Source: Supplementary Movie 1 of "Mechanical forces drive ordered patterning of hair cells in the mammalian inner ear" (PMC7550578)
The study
The authors ask how the hearing organ of the mouse, the organ of Corti, goes from a disordered cell layer to regular rows of hair cells separated by supporting cells. They combine fixed cochleae of different ages, live imaging of cochlear explants and computer models.

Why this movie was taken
It is part of the basic description of live, unperturbed tissue at an early stage. It shows the mid-apex region of a cochlear explant from an E15.5 ZO1-EGFP mouse embryo. Green is ZO1-EGFP, a tight-junction marker that outlines cells at the apical surface; no marker separates the cell types. It is a single panel, filmed by Airyscan confocal microscopy and shown as projected z-stacks. For analysis, the authors rotate movies so that inner hair cells are at the bottom and outer hair cells at the top; Hensen cells lie lateral to the outer hair cells. The printed clock (h:m) runs from 00:00 to 07:00, about 15 min per frame. The scale bar is probably 10 µm (from the matching figure).

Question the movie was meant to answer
Do cells in different parts of this tissue change position or shape over several hours, and if so, how?

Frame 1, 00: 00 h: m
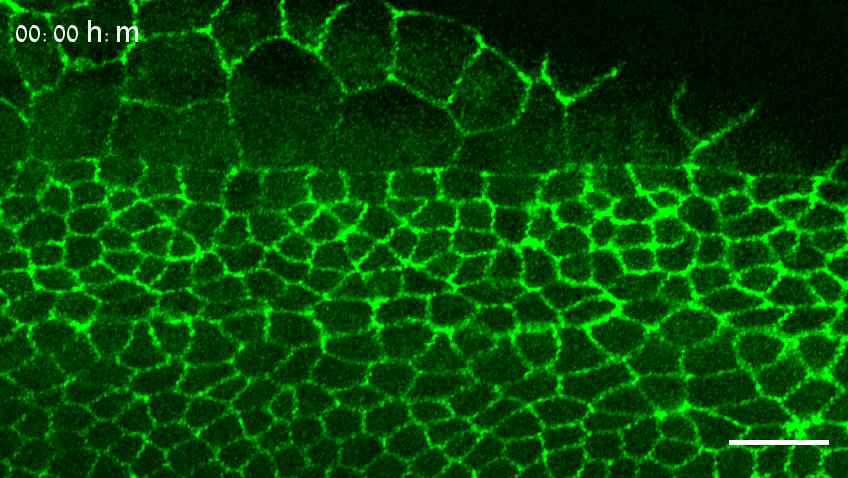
The organ of Corti is a sheet of mechanosensory hair cells and supporting cells, joined near their apical surfaces by tight junctions and adherens junctions. ZO1-EGFP marks the tight junctions, so each closed outline is one cell's apex. In the mature organ, one row of inner hair cells and three rows of outer hair cells are separated by supporting cells, with pillar cells between the two hair-cell types. In other epithelia, such order arises when junctions shrink and regrow so that cells swap neighbours, under actomyosin tension and differential adhesion. Live imaging asks whether cells here slide, exchange neighbours or change shape.

At E15.5 the mid-apex is still immature. In the prospective outer hair cell region, small apices of varied size and shape pack together without a clean alternating mosaic. Medial to them, a band of flattened cells probably includes future pillar cells, bordered by larger, rounder cells that are probably inner hair cells, already roughly in line. Further medially lie small, irregular cells, probably of the greater epithelial ridge. Laterally, much broader cells, probably Hensen or neighbouring lateral cells, meet the sensory region at a strikingly straight border. Their open outlines probably reflect tissue leaving the imaged depth. Identities rest on position and shape alone, and one frame cannot reveal motion.

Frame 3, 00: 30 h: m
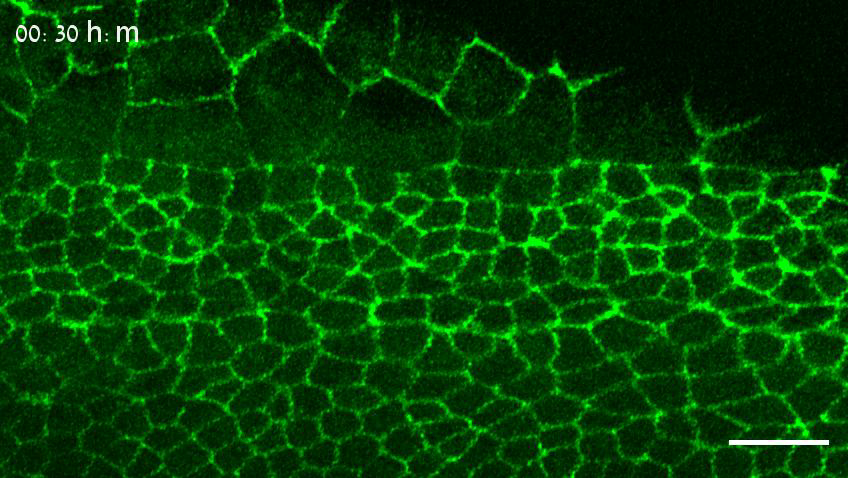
Over this first half hour the epithelium keeps its overall order while its junctions remodel locally. Most apices can be followed among the same neighbours. The bands of probable inner hair cells and flattened putative pillar cells stay in place, and I cannot trace a complete neighbour exchange.

In the outer hair cell region, small apices change outline, and ZO1 concentrates at one multicellular meeting point while persisting at several others. Such foci may mark short junctions under actomyosin tension that could later shrink or regrow, though ZO1 does not measure tension. Some bright medial foci fade, which may be only a change in depth.

The probable Hensen cells mostly shift by under 1 µm along the organ's long axis, and the sensory cells touching them shift the same way by as much or slightly more, up to about 1.4 µm toward one end of the field. The two compartments therefore do not yet slide past each other at the straight border. Far medially, the probable greater epithelial ridge cells creep about 0.4 µm the opposite way, mostly in the first 15 minutes. A difference between lateral and medial tissue cannot be uniform drift, but one small step could still be explant deformation. Sustained movement in the same direction would support shear.

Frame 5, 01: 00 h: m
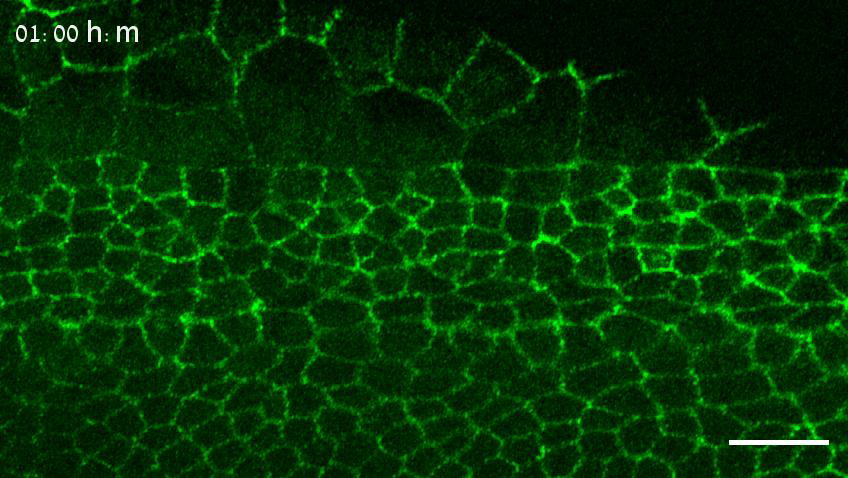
The lateral part of the epithelium keeps moving along the organ's long axis, while the more medial tissue barely moves. At one end of the field, the junction vertices of the probable Hensen cells advance by 1–2 µm in steady steps. Many outer hair cell region apices there go the same way, mostly by about 1 µm, while vertices near the probable inner hair cells shift much less. This gradient argues against uniform drift and suggests shear or stretch of the sheet, though uneven explant deformation remains possible.

The straight border probably transmits drag: two Hensen junctions tilt because their outer ends advance further than their feet on the border. The motion is spread over several rows of cells rather than confined to a step at the border.

Locally, one apex in the row touching the Hensen cells narrows by roughly a third, probably as its junctions adjust to uneven movement. In the outer hair cell region near the flattened cells, two junctions shorten to under 1 µm, each about half its starting length or less, so that four apices nearly meet at ZO1-rich points. This is how a neighbour exchange begins, but none is complete yet. ZO1 dims broadly, probably from bleaching or depth, so fading foci do not show released tension.

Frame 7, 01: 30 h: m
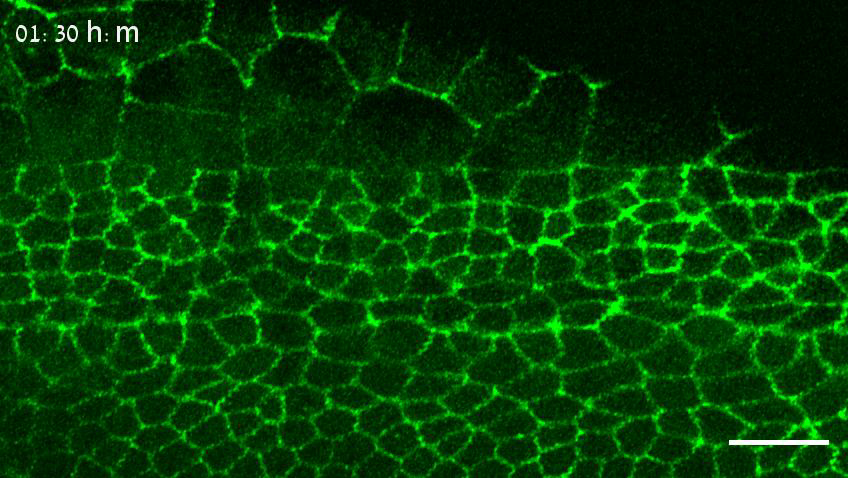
The lateral epithelium keeps moving the same way along the organ's long axis, at about 1 µm per half hour where it moves fastest, while the probable inner hair cells hardly move and the medial-most cells creep the opposite way by under 0.5 µm. Shear across the sheet has therefore persisted. Hensen-cell movement remains uneven: vertices at one end of the field advance by roughly 1 µm, while those at the other stay put or drift back slightly, so this compartment is also stretching.

At the straight border the lead is not constant. Near one Hensen-cell junction, the flanking sensory-cell junctions advance about 0.5 µm further than the Hensen foot between them, so the border probably alternates between transmitting drag and slipping.

Beside the flattened band near the leading end, the epithelium completes a neighbour exchange. Two apices separate as their last short junction closes at a ZO1-rich four-cell point, and from 01:15 an outer hair cell region apex forms a new contact with a flattened cell, about 1.6 µm long by 01:30. Shear carries the lateral cell past its medial neighbour here, which probably helps pull the old junction closed, though active junction shortening could contribute.

ZO1 brightens again across the sensory and medial cells, so bleaching alone cannot explain the earlier dimming; focal depth or acquisition is likelier.

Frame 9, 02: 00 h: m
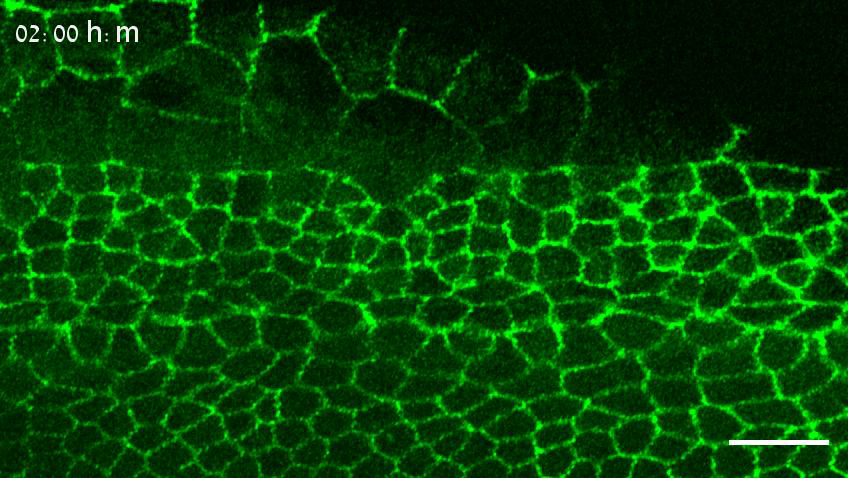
The lateral epithelium is now being pulled in two directions, so the earlier picture of one shared flow no longer fits. Most Hensen-cell vertices shift about 0.5–1.5 µm toward one end of the organ, mainly in the last 15 minutes, while the adjoining sensory cells largely hold position. Toward the opposite end, border-row sensory apices advance 1–2 µm the other way, carrying one visible Hensen junction with them. This supports both slip at the border and stretch within each compartment, possibly driven by uneven tension or explant relaxation. The probable inner hair cells still show little net movement.

Mid-field, the straight border loses its line as flanking sensory junctions splay around a wedge-shaped gap. One border apex may be widening laterally, or its junctions may have left the imaged depth.

Near the moving end, a short ZO1-rich junction compacts to a point where several apices meet. Junction shortening of this kind can precede neighbour exchange, but no new contact has yet emerged.

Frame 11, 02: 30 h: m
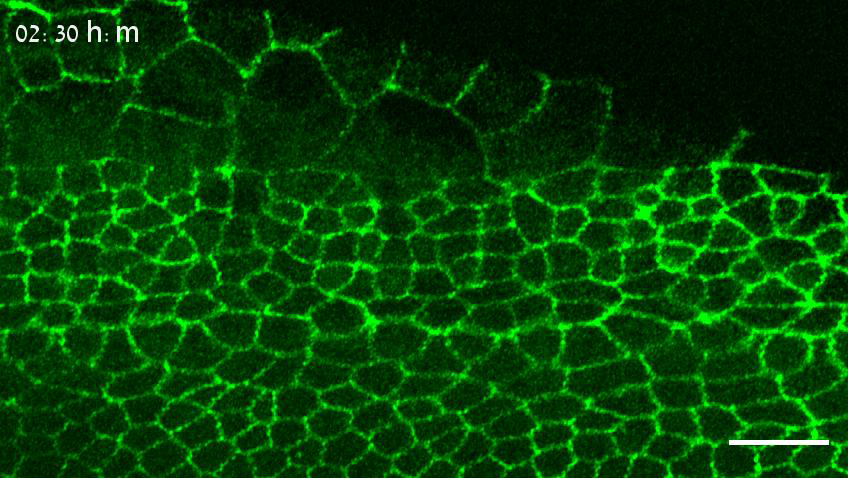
The lateral epithelium again shears along the organ's long axis, now with Hensen and sensory cells moving together at the end where Hensen cells leave the imaged depth. Probable Hensen vertices there advance about 1–2 µm toward that end, while those at the opposite end largely hold position, so this compartment keeps stretching. One Hensen junction and the sensory-cell junction it meets at the straight border advance together by 2–3 µm, mostly in the first 15 minutes. The border therefore transmits force here; the opposed motion I described before was not sustained at this site.

Movement falls to about 1 µm a row or two medially and to under 0.5 µm near the probable inner hair cells. A border sensory apex beside the moving junction lengthens along the axis and tapers to a point, probably stretched by this uneven motion. The strongest multicellular ZO1 focus travels with its neighbours without resolving.

Beside the flattened band, a second neighbour exchange goes through. The apex that had lost its flattened neighbour is carried on, and the apex following it makes contact with the next flattened cell from about 02:15, over roughly 1 µm by 02:30. Cells of the outer hair cell region are thus sliding past the flattened band by swapping neighbours, not only by stretching.

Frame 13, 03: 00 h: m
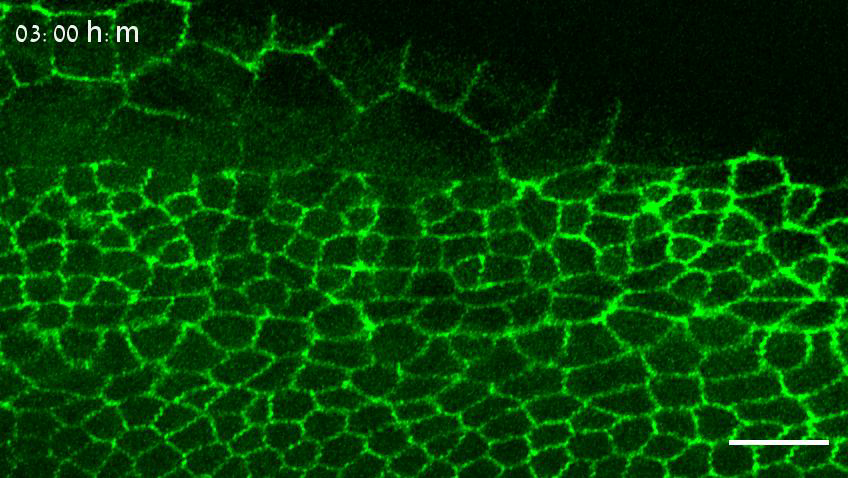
The lateral epithelium keeps shearing along the organ's long axis, with Hensen and sensory cells again moving together at the leading end. Several probable Hensen vertices there advance about 1 µm, while those at the opposite end hold or drift back, so the Hensen sheet continues to stretch. The probable inner hair cells barely move, so the gradient across the organ persists.

The clearest shape change is in a border-row sensory apex at the leading end. It widens along the axis from about 4 to 5 µm and bulges laterally, its leading side advancing further than its trailing side. This could be passive stretch or apical expansion. The elongated apex ahead of it loses its lateral outline, and the Hensen junction behind fades; both probably leave the imaged depth, so I would not call this cell loss. A small round apex just medial becomes a tapered wedge, consistent with uneven strain.

The strongest ZO1 focus travels about 1 µm with its neighbours without resolving. Just medial to it, a junction that was about 2.5 µm long at the start shrinks from about 1 µm to almost a point, and another mid-row junction in the outer hair cell region shortens from about 1.6 to 1 µm. Both look like the closing half of a neighbour exchange, while the new contact beside the flattened band lengthens to nearly 2 µm.

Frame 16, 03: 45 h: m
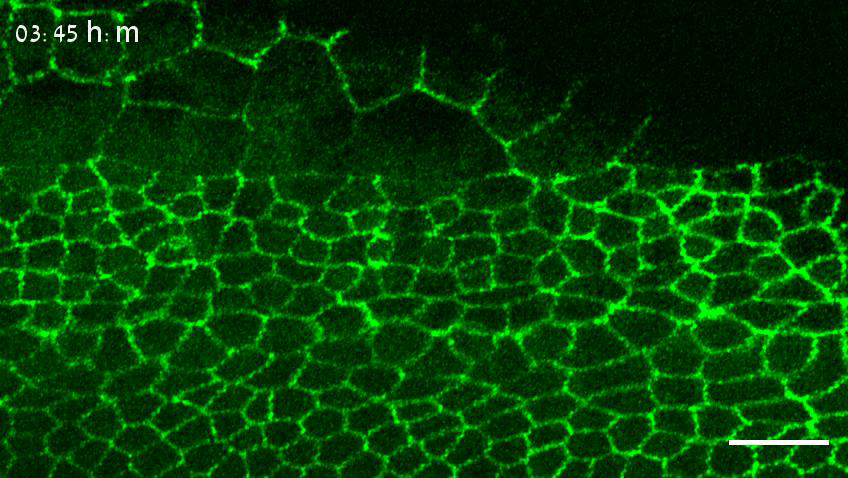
The lateral epithelium keeps shearing along the organ's long axis. Near the leading end, probable Hensen vertices advance about 1.5–2 µm, while several toward the opposite end hold, so that sheet stretches further. Border-row sensory junctions farther along advance 2–3 µm. Movement drops to about 1.5 µm in the next rows, and to under 1 µm near the flattened cells and probable inner hair cells. The widened border apex broadens slightly more as its leading side outruns its trailing side, though its lateral outline fades, probably with depth.

Within the outer hair cell region the sheared cells swap neighbours. In one group of four mid-row apices, the shared junction closes to a ZO1-rich point by 03:15; from 03:30 the two flanking apices touch, and their new junction is about 1 µm long by 03:45. A second group, just medial to the strongest ZO1 focus, is at the same four-cell stage: two apices that were side by side have parted by 03:15, and those lateral and medial to them are about to meet.

The focus itself, which had stayed compact, now loosens. A tiny apex just lateral to it narrows almost to a line by 03:30, and by 03:45 the bright knot has given way to short, distinct junctions around this small triangular apex. Crowded vertices are probably resolving as the sheet strains.

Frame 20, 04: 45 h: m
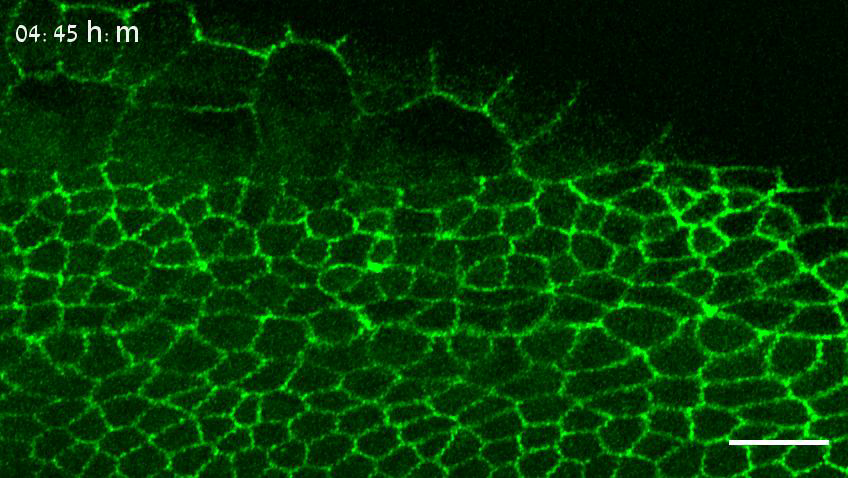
The lateral epithelium keeps shearing along the organ's long axis, but strain differs from one cell to the next. Several probable Hensen vertices advance 1–2 µm and border-row sensory junctions at the leading end about 1.5–3 µm, while the medial-most cells toward the trailing end creep about 1 µm the opposite way. One border apex lengthens along the axis by about 1.5 µm, yet its leading neighbour shortens by about 1 µm. Cells in this row therefore do not stretch evenly, perhaps because they differ in stiffness or contractility.

Just medial to the loosened ZO1 knot, the second group of four apices completes its neighbour exchange. From 04:00 the lateral and medial apices touch, and by 04:45 their new junction has grown to about 2 µm, holding apart two cells that began the movie side by side. The small triangular apex at the former knot opens until about 04:15–04:30, then narrows again, so it is deforming rather than leaving the surface.

A few rows medially, a rounded apex becomes distinct from 04:15, through apical expansion or a depth change. Beside the flattened cells, the bright ZO1 focus stays put along the axis while the junction it marks shrinks from about 1.5 to 0.5 µm, bringing a large probable inner hair cell and three more lateral cells toward one point.

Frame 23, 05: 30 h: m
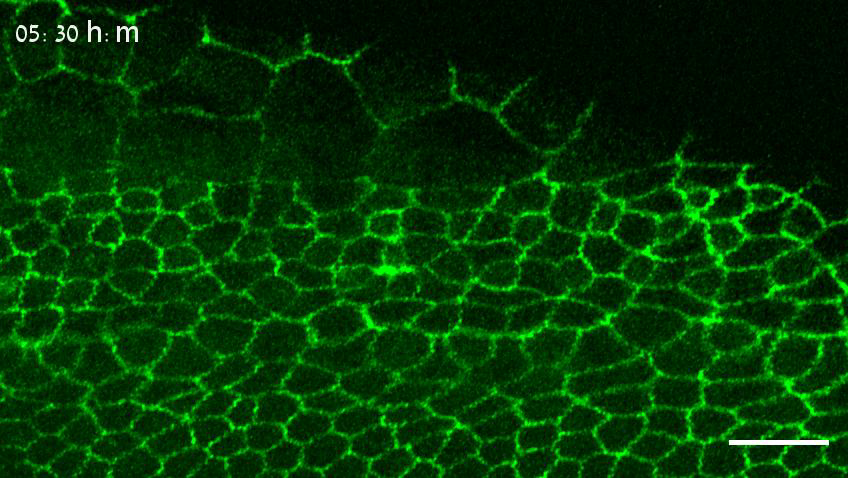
The lateral epithelium keeps shearing along the organ's long axis. Toward the leading end, most probable Hensen vertices and border-row sensory junctions advance about 1–3 µm, while Hensen vertices at the opposite end move about 1 µm or less, and the medial cells barely move along the axis.

The ZO1 focus beside the flattened cells resolves in another neighbour exchange. The large apex medial to it, probably an inner hair cell, loses its last contact with the more lateral apex above by 05:00, and two flattened cells that had been held apart meet along a new oblique junction about 1.4 µm long by 05:30. The focus shifts nearly 1 µm medially as this junction grows, and the large apex flattens by about a quarter. Exchange is therefore also reaching the flattened band, where the moving and near-still cells adjoin.

In the mid-field outer hair cell region, a tiny apex loses its distinct outline while the ZO1 spot at its medial edge spreads into a bar along the axis and moves about 1.5 µm. The apex may be constricting, perhaps before delamination or neighbour exchange, but haze above the bar makes a depth change equally plausible.

Near the leading border, the small triangular apex persists about 2 µm wide, beside the lengthening junction formed by the earlier exchange.

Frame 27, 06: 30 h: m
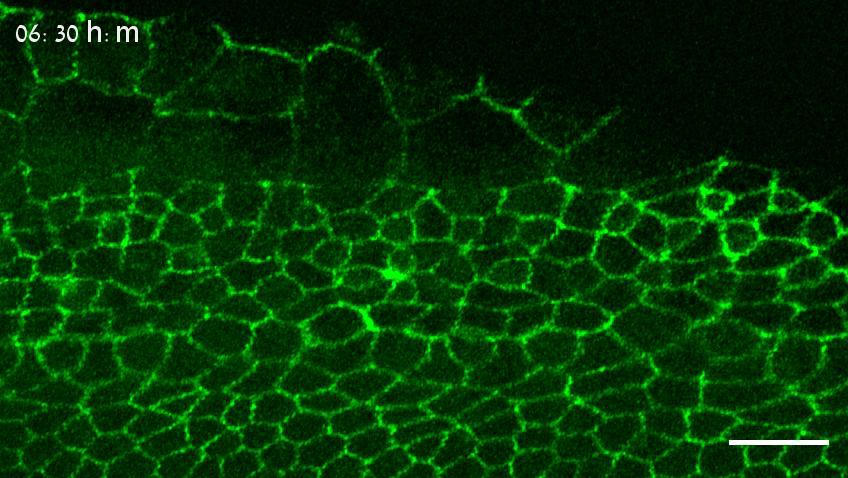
The lateral epithelium keeps shearing along the organ's long axis, but the probable Hensen sheet has stopped stretching. Its trailing and middle vertices now advance about 2–3.5 µm, mostly after 05:45, while the leading ones near the border advance only 1–1.5 µm. The sheet is therefore catching up with itself, so its earlier lengthening was not steady. The thick ZO1-rich junction near the probable inner hair cells stays put.

At the leading border, one sensory vertex advances about 4 µm, then pauses after 06:15, while the vertex ahead gains about 3 µm, so the apex between them shortens. Just medial, the small triangular apex becomes a ZO1-rich ring and its angular neighbour also rounds. That neighbour is one of the two cells joined by the exchange at the former ZO1 knot. Increased junctional tension could round them, as could relief of stretch. Hair cells round as they mature, but these cells' identity is unknown.

In mid-field, the tiny apex that had lost its outline becomes distinct again by 06:00 and the ZO1 bar compacts, which argues against my suggestion of delamination. The contacts made by the earlier exchanges hold, so those rearrangements were not flickers.

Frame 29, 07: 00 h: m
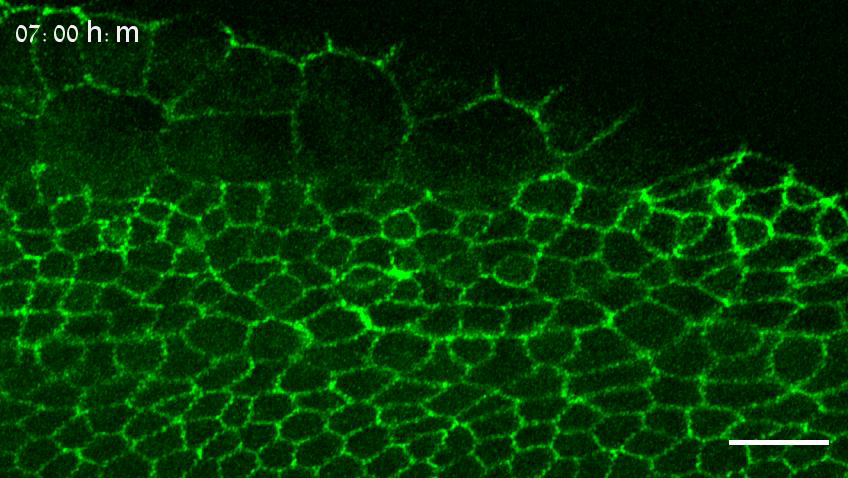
The lateral epithelium is still shearing along the organ's long axis at the end of the movie, and stretch has returned to the leading part of the probable Hensen sheet. Its leading free vertices advance about 1.5–2 µm, those further back mostly 0–1 µm. The foot of the leading Hensen junction lags its outer end, so the border probably still resists slip. Probable inner hair cells and the thick ZO1-rich junction beside them hardly move.

At the leading border, the ZO1-rich ring and its rounded neighbour keep their compact shapes while carried about 1 µm, so their rounding was not momentary. The short junction linking them shrinks, and another small apex beside them rounds. A wedge-shaped apex behind the ring may gain contact with a small border apex, but I cannot trace every junction through depth to confirm this one.

Over seven hours, then, lateral cells have shifted relative to medial ones, partly by stretching and partly by swapping neighbours, and the new contacts from the earlier exchanges are still in place. Shear of this kind could help align cells by forcing such swaps, but ordering into rows is not visible here.

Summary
The organ of Corti begins as a sheet of hair cells and supporting cells joined by tight junctions, whose apices must be rearranged into regular rows. At E15.5, ZO1-EGFP shows small, irregularly packed apices in the outer hair cell region, between broad, probable Hensen cells laterally and flattened, probable pillar cells beside the probable inner hair cells.

The lateral epithelium shifted along the organ's long axis, faintly in the first half hour and clearly from 01:00. By 07:00, mid-field Hensen vertices had advanced roughly 7–10 µm, those at the trailing end about 4–5 µm, and a Hensen junction at the leading end about 18 µm. Medial cells stayed near their places or, in the probable greater epithelial ridge, crept up to 6 µm the other way, most at the trailing end. The sheet therefore sheared and also lengthened along the axis. In part of the field the outer hair cell rows travelled together by 8–9 µm and the motion dropped off sharply at the flattened cells. Flow was uneven, with pauses, stretch and recoil. Apices lengthened, narrowed or rounded, and some changes reversed. Cells also exchanged neighbours: junctions shrank to four-cell points and new ones grew and lasted, beginning at about 01:15, 02:15, 03:30, 04:00 and 05:00. Rows did not become visibly more regular.

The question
Cells in different parts do move differently. Lateral cells travel along the organ while those near the probable inner hair cells largely hold position, as comparing 00:00, 03:00 and 07:00 shows. Because the medial cells stay still or move the opposite way, whole-explant drift cannot explain this, though uneven explant relaxation could. Shapes also change: border-row apices widen or lengthen (03:00–04:45), and small apices near the leading border round up (06:30–07:00). Relative movement is partly taken up by neighbour exchange, which is concentrated in and just beside the outer hair cell region and much rarer in the medial-most cells.

The movie therefore answers clearly for relative displacement and for exchange of neighbours, less so for shape. Depth changes obscure some outlines, cell types are unlabelled, and one explant shows neither the force source nor whether shear improves order.

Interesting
First, ZO1-rich points where four or more cells meet resolve into new contacts. One junction about 2.5 µm long at the start closed by 03:15, and a new one perpendicular to it appeared at 04:00 and was over 3 µm long by 07:00. I am confident of the exchange; whether shear forces it or local contraction drives it is unknown. Imaging live myosin II, and blocking it, would show whether contraction precedes each closure.

Second, the straight Hensen border becomes uneven, splaying at 02:00 and bulging by 07:00. It may be a tensile boundary that deforms under shear. I am moderately sure of the change, though depth contributes. Laser ablation and live myosin II imaging along the border would test its tension.

Third, two small apices rounded at 06:30 and stayed round at 07:00 while being carried along; one had earlier gained a neighbour by exchange. Hair cells may be acquiring stiffer, rounder apices, or stretch may have been relieved. The rounding is fairly clear; its meaning is not. Adding a live Atoh1 reporter would show whether these are hair cells.

